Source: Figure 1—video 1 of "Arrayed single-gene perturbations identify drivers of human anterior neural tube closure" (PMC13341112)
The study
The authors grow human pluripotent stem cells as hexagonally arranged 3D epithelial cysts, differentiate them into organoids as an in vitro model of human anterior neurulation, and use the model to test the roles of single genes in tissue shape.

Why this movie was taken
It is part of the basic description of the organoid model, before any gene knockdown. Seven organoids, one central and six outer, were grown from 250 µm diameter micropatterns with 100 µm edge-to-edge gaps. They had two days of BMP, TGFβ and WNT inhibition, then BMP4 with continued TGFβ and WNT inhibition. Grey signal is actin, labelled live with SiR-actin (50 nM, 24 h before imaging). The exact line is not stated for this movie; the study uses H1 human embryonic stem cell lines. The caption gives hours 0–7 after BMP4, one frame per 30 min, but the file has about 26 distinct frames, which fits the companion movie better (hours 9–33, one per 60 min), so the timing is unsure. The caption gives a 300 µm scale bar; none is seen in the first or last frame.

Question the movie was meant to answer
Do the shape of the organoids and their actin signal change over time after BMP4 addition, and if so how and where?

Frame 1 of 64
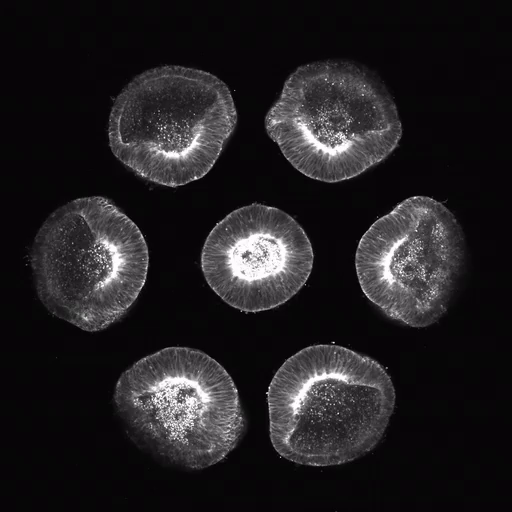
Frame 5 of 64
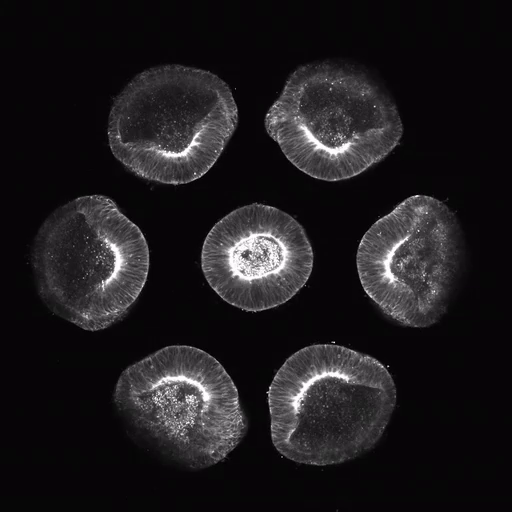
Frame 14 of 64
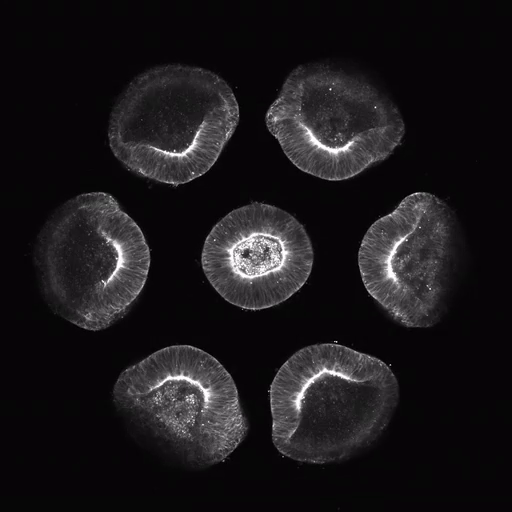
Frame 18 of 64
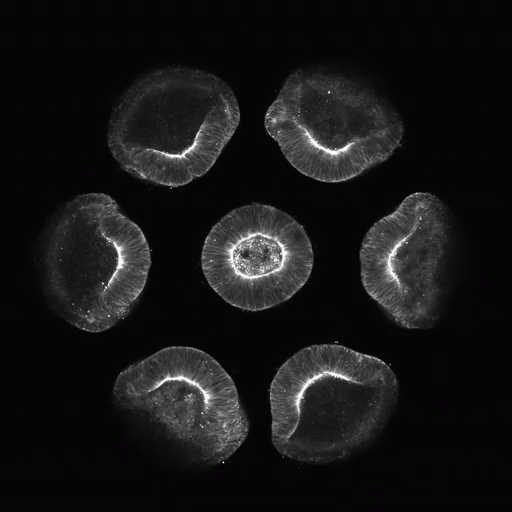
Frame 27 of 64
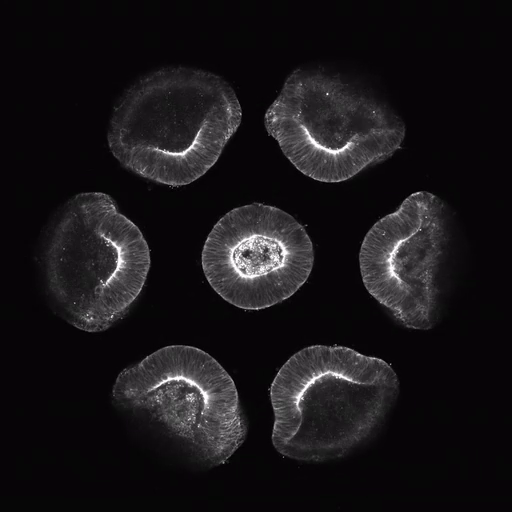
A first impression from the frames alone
Wall height follows where the neighbours are. Seen: the organoid surrounded on all sides is tall-walled all round. Each outer organoid is tall only on the side facing the array and has weaker apical actin outward, and this orientation never changes. Inference: organoids may shape each other across cell-free gaps by secreted inhibitors, local depletion of medium factors or retained matrix, so the array would act as one signalling unit. This arrangement is part of the model, but the frames do not show which cue acts, and six of six agree.

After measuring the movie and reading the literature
Outer organoids thicken toward the array centre
In a ring of six human organoids around a seventh, all six outer ones have their strongest inner-surface actin on the side facing the middle, with a clearly thinner outward wall in the four that can be measured, while the middle one is tall all round; the paper already reports this inward-facing pattern, and what causes it was not tested there.

What could not be tested comes first: there are no isolated organoids, altered layouts, removed neighbours or BMP-activity maps in the movies or in the parts of the paper I read. The cause of the pattern is therefore untested.

The pattern itself is real. Seven organoids sit in a hexagon with one in the middle. In all six outer organoids the strongest apical actin points to the central one, within 20 degrees in 90 of 90 organoid-frames, while the central organoid has no direction by the same measure. Inward walls are 76-83 um in six of six in frame 1, and the central wall is about 87 um. Outward walls are 34-53 um in four of six; in two the reading was no thinner, most likely because lumen signal was picked up, and later most outward walls leave focus. Weaker measures scatter more: basal-band direction -28 to +35 degrees. Video 2 shows the same direction in 147 of 150 organoid-frames, the misses falling at closure when the measure has no strength left; it may be the same array.

The brief's doubt on timing is mostly settled: 15 distinct images match hours 0-7 and 25 match hours 9-33. Yet frame 1 is more advanced than fixed Day 1 organoids, so the movie starts after the direction was chosen.

The paper already states this pattern and shows it in fixed arrays and most knockdowns. It is a designed property of the model.

The idea that organoids influence each other is partly supported. In one array per condition, judged by eye, the same hexagon keeps OTX2 rings in four of four low or late BMP4 conditions and becomes one-sided in two of two with 10 ng/ml from Day 0. Layout alone seems insufficient. Against a simple rule, ZNF521-knockdown arrays (three of three) carry ECAD around many organoids, the central one included. In circular colonies given dual SMAD inhibition and then BMP4, the colony's own edge becomes non-neural; in this hexagon the outer rim does.

Pooled inhibitor, ligand depletion and a matrix effect all remain open, and in a regular hexagon 'toward neighbours' and 'toward the centre' are the same direction. Staining for pSMAD1/5 in the first hours after BMP4 in single organoids, pairs, rows and hexagons at several gaps would decide. The group's 2023 papers could not be opened and may contain part of this. Confirmed, already in the paper, mechanism open: low score.

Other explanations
1. Ligand depletion or restricted BMP access (about 35%): fits dose dependence and the neural centre; not separable from 2.
2. Secreted BMP inhibitor pooled between organoids (about 40%): fits the same data; no source or loss test.
3. Mechanical or matrix effect of position, alone or revealed by BMP (about 15%): against it alone, same layout at low or late BMP4 keeps OTX2 rings (one array each, by eye); gaps are cell-free in the movie. Retained matrix not tested.
4. Imaging artefact (under 3%): against, six radial directions, thickness difference in 4 of 4 readable organoids, fixed stains agree. Defocus does exaggerate outward dimming.
5. Chance or cell-autonomous polarity (under 1%): 6 of 6 here, and the same layout in the paper's other control arrays.
6. Local neighbours versus array centre: the same direction in a regular hexagon, so not separable here.

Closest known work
Nearest opened: PMC13341112 (source): same inward/outward pattern, cue not tested; PMC12330715 (its preprint): same. PMC12440350 (eLife Insight): describes the model, no neighbour effect. PMC9033270 (YAP neuruloids, passages): circular colonies with dual SMAD inhibition then BMP4 make non-neural ectoderm at the edge and neural in the centre; same fates, but set by each colony's own edge and not by the array. Not available: PMC10122509 (Anand 2023), PMC10025047 (Yaman 2023), PMC8828633 (Karzbrun 2021). From memory, a lead only: Anand 2023 tunes 'spatial coupling' of organoids, which may already cover the idea. Left as new: nothing in the pattern; at most the reading of the BMP dose panels as a clue to the cue.

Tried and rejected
Local neighbours versus array centre by arc edges: half-maximum arcs -92/-43 to +51/+84 degrees cover the +/-60 degree adjacent neighbours but are too variable with n=6. Time trends of actin polarity: rejected for saturation, dimming and defocus. Outward thickness over time: rejected, unreadable after defocus. Arrays with a missing neighbour in Figures 1, 2, 4: none clear. Searches for spacing effects: no direct test in the open collection.

